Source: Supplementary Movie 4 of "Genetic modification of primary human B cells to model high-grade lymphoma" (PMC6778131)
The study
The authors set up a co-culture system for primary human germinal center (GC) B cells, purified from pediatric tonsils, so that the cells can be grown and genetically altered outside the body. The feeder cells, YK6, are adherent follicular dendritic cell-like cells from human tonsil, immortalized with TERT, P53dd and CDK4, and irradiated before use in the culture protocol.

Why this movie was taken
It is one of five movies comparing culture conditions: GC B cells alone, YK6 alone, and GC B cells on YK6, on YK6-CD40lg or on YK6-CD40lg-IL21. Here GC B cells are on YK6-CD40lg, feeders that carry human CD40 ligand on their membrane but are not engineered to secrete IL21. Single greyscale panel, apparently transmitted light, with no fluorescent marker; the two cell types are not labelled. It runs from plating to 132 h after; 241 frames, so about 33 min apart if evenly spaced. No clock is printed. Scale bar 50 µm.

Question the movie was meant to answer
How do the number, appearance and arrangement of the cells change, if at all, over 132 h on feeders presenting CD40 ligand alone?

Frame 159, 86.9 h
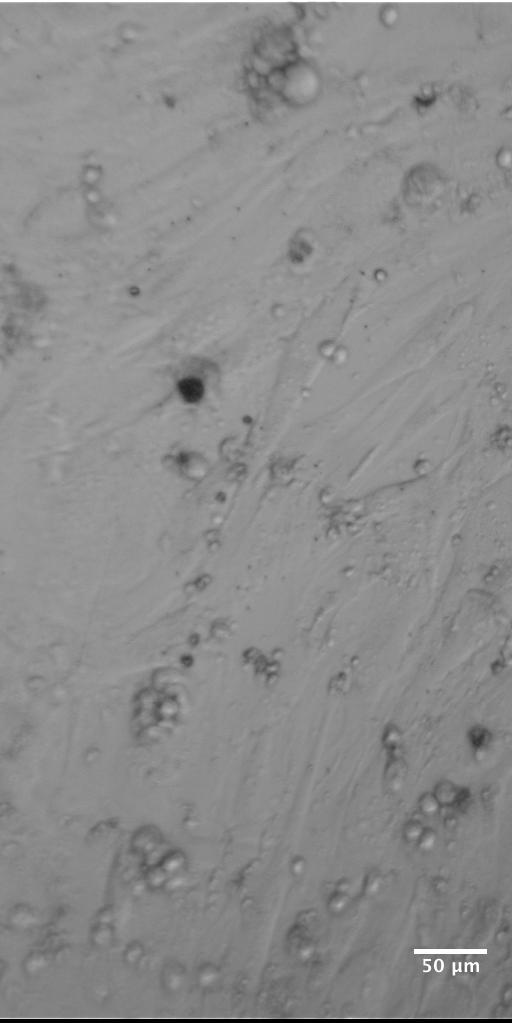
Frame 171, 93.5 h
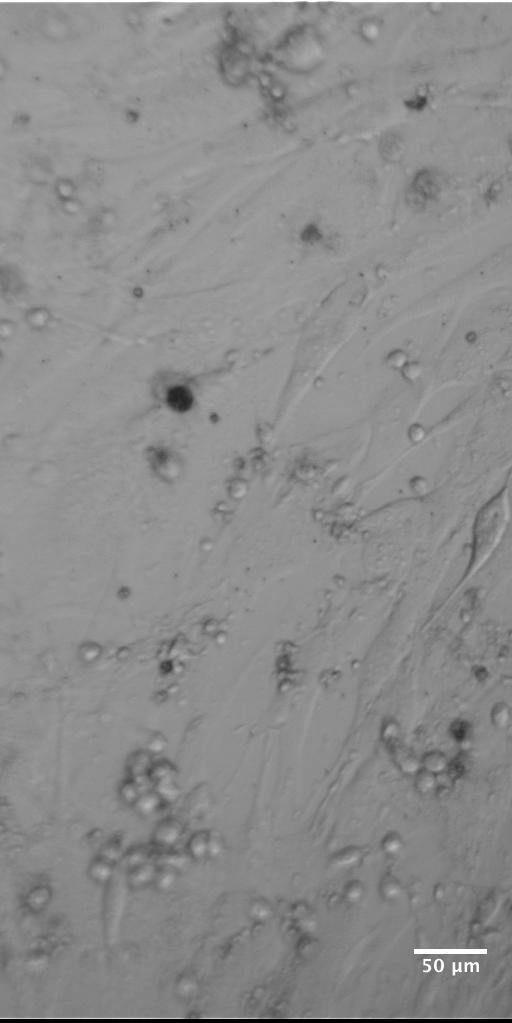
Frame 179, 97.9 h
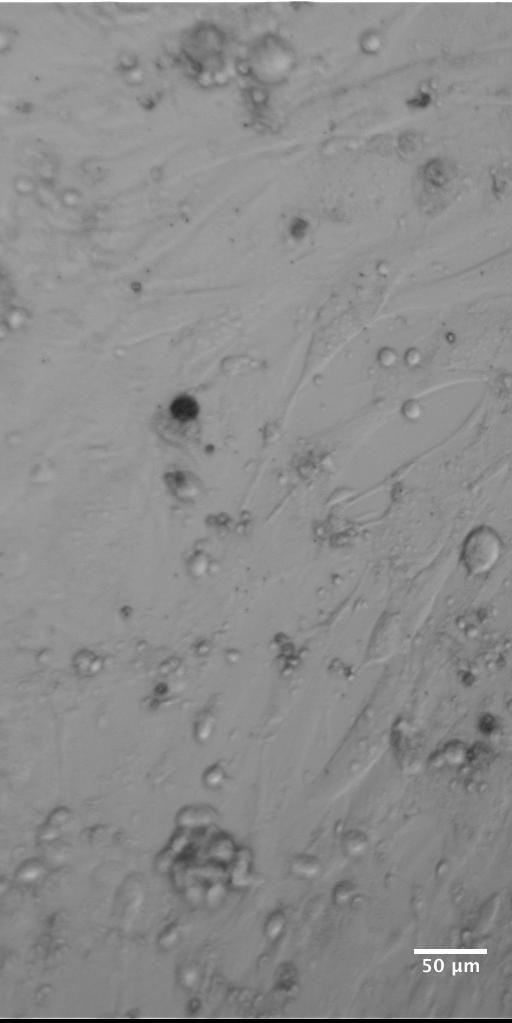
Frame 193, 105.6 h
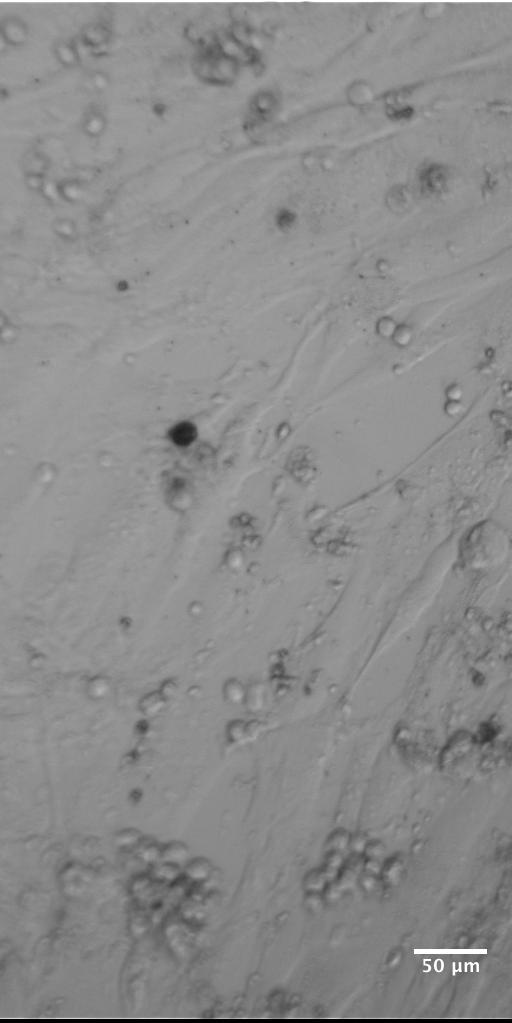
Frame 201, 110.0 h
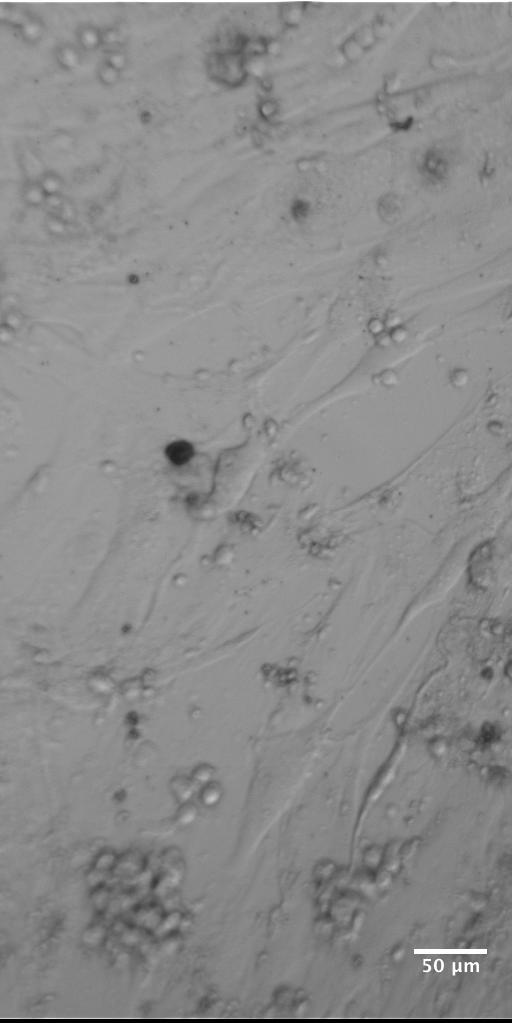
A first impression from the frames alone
One B-cell clone divides about daily on CD40 ligand feeders, with nearly synchronous sisters. Seen: one blast of about 14 µm is replaced by two equal cells at 85.8 h. These enlarge and are replaced by pairs at 108.4 and 110.0 h. The four stay together while moving tens of µm, and a fifth small outline appears in the last frame. Sister cycles of about 22.6 and 24 h differ by only 1.6 h. Established: germinal center B cells in vivo can cycle much faster, and strong T-cell help accelerates cycling. Inference: contact CD40 signalling permits cycling at a slow, inherited pace, and the missing signal may set cycle speed as well as survival. This is one well-resolved lineage, so generality is unknown.

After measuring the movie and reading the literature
B-cell clone divides daily without added IL21
On feeder cells carrying CD40 ligand alone, one human B cell can be followed as it becomes two and then four, each daughter taking about a day to divide; one clone on feeders that also make IL21 took nine to ten hours, but too few cells were timed to say that IL21 is the cause.

First, what could not be tested. The claim that a missing signal sets cycle speed needs many lineages, matched in age, with replicates. These movies offer one field per condition, and the IL21 field is too crowded at the ages when the CD40-ligand-only clone divides. Inherited pace needs many sister pairs; there is one complete pair.

What is seen is clear. A lone round cell becomes two at 85.8 h. Both daughters (2 of 2) divide, at 108.35 and 110.0 h: cycles of 22.55 and 24.2 h at an assumed 33 min per frame. The quartet persists with no cell joining, which answers the first reader's refutation test. In the last frame 1 of 4 cells appears to split, after 22.0-23.7 h, on that frame's evidence alone. Frame repeats, drift and focus do not explain this. A second isolated blast gives one probable cycle of 25.85 h, with a gap in its track. That is four values from two lineages, two of them firm.

In the IL21 movie one blast's two daughters divide after 8.8 and 9.9 h, about 2.5 times faster. Against a simple contrast, another daughter there is undivided for about 13 h before it reaches the field edge and an ambiguous track took about 12.6 h; the clones differ in age by about 38 h; and Fig. 1c, read by eye, gives doubling over days 3-5 of about 25 and 18 h, a ratio of only 1.4. Whole-frame counts agree in direction but are unreliable: the feeder-only movie is not zero and Movie 4 falls at the end. So the direction is plausible; size and cause are untested.

Sisters differ by 1.65 h, but the probable second lineage is only 1.65-3.3 h longer, so common timing is as good an account as inheritance.

The source paper plots net growth in Fig. 1c and Supplementary Fig. 1b and gives no clone timing in the passages read. The nearest opened paper shows CD40 strength setting mouse B-cell division times of 15.6-30.9 h with concordant siblings; another shows IL-21 speeding cycling in mice; a third shows 10 h cycles and correlated siblings under CpG.

Verdict: observation confirmed; slow cycling on CD40 ligand alone supported for one clone and probable in a second; IL21 cause untested; inheritance not testable. What remains new is a small set of clone division times in human cells.

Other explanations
1. Neighbours joining, not division (0.02): excluded for two-to-four, where a large cell is replaced by two smaller touching cells with no arrival. Not excluded with the same force for the last-frame split. 2. Cells are feeders (0.03): the blast is small, round and motile, rounded feeder-like bodies are far larger and spread feeders flat; there is no marker. 3. Sister similarity is inherited timing (cannot tell): for, 1.65 h difference; against, the probable second lineage is only 1.65-3.3 h longer, so all cells here may have similar cycles. 4. Slow pace reflects culture age, bare ground or choice of isolated cells, not lack of IL21 (0.35): the Movie 5 clone was also isolated but about 38 h younger. 5. Wrong time scale (0.05): would rescale all cycles equally if both movies share an interval.

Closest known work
Nearest opened: PMC6139340 (passages): live imaging of sibling mouse B cells; fitted mean division times 15.6, 20.1 and 30.9 h as anti-CD40 falls, sibling concordance unaffected by dose. Same: CD40 sets division time, sisters alike, and its range brackets our Movie 4 times. Differs: mouse, soluble agonist, no IL21 contrast in the passages read. PMC9442303 (passages): IL-21 raises cycle speed and re-entry in early mouse B-cell responses in vivo, with similar active caspase-3; same direction as Movie 5 against 4, no clone timing in passages read. PMC2880079 (passages): CpG-stimulated B cells, later divisions average about 10 h, siblings correlated; shows a 10 h cycle needs no IL21. Abstract only: PMC8660905 (IL-21 prevents G1 accumulation in light-zone GC B cells but does not affect dark-zone cycling, a check, which limits the IL21 reading); PMC12304294 (human B cells on CD40L feeders with BAFF, IL-4, IL-21). Left as new: clone-level division times, 2 clean cycles per condition, in human GC B cells on FDC-like feeders.

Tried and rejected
Diameter curves from masks: touching cells merge and masks leak, so growth rate was not used. Whole-frame bright-core counts: at threshold 12 Movie 4 falls from 120 to 95 between frames 230 and 241, Movie 1 (no feeders) rises from 20 to 60 then drops to 21 at frame 200, Movie 3 jumps to 84 at frame 170 and back, and feeder-only Movie 2 reaches 29 with no B cells; so these count focus and debris too, and the doubling times are weak, depending on the end frames chosen. A Movie 4 blast seen whole for at least 9 h and splitting at frame 143 was lost in a cluster. A Movie 5 blast splitting at frame 137 lost identity. Movie 5 third-round divisions near frames 120-122 were not timed because an outside cell had joined. No time-matched Movie 5 lineage could be followed at 85-130 h. Only isolated cells could be tracked, so slow or clustered cells are under-sampled in both movies.

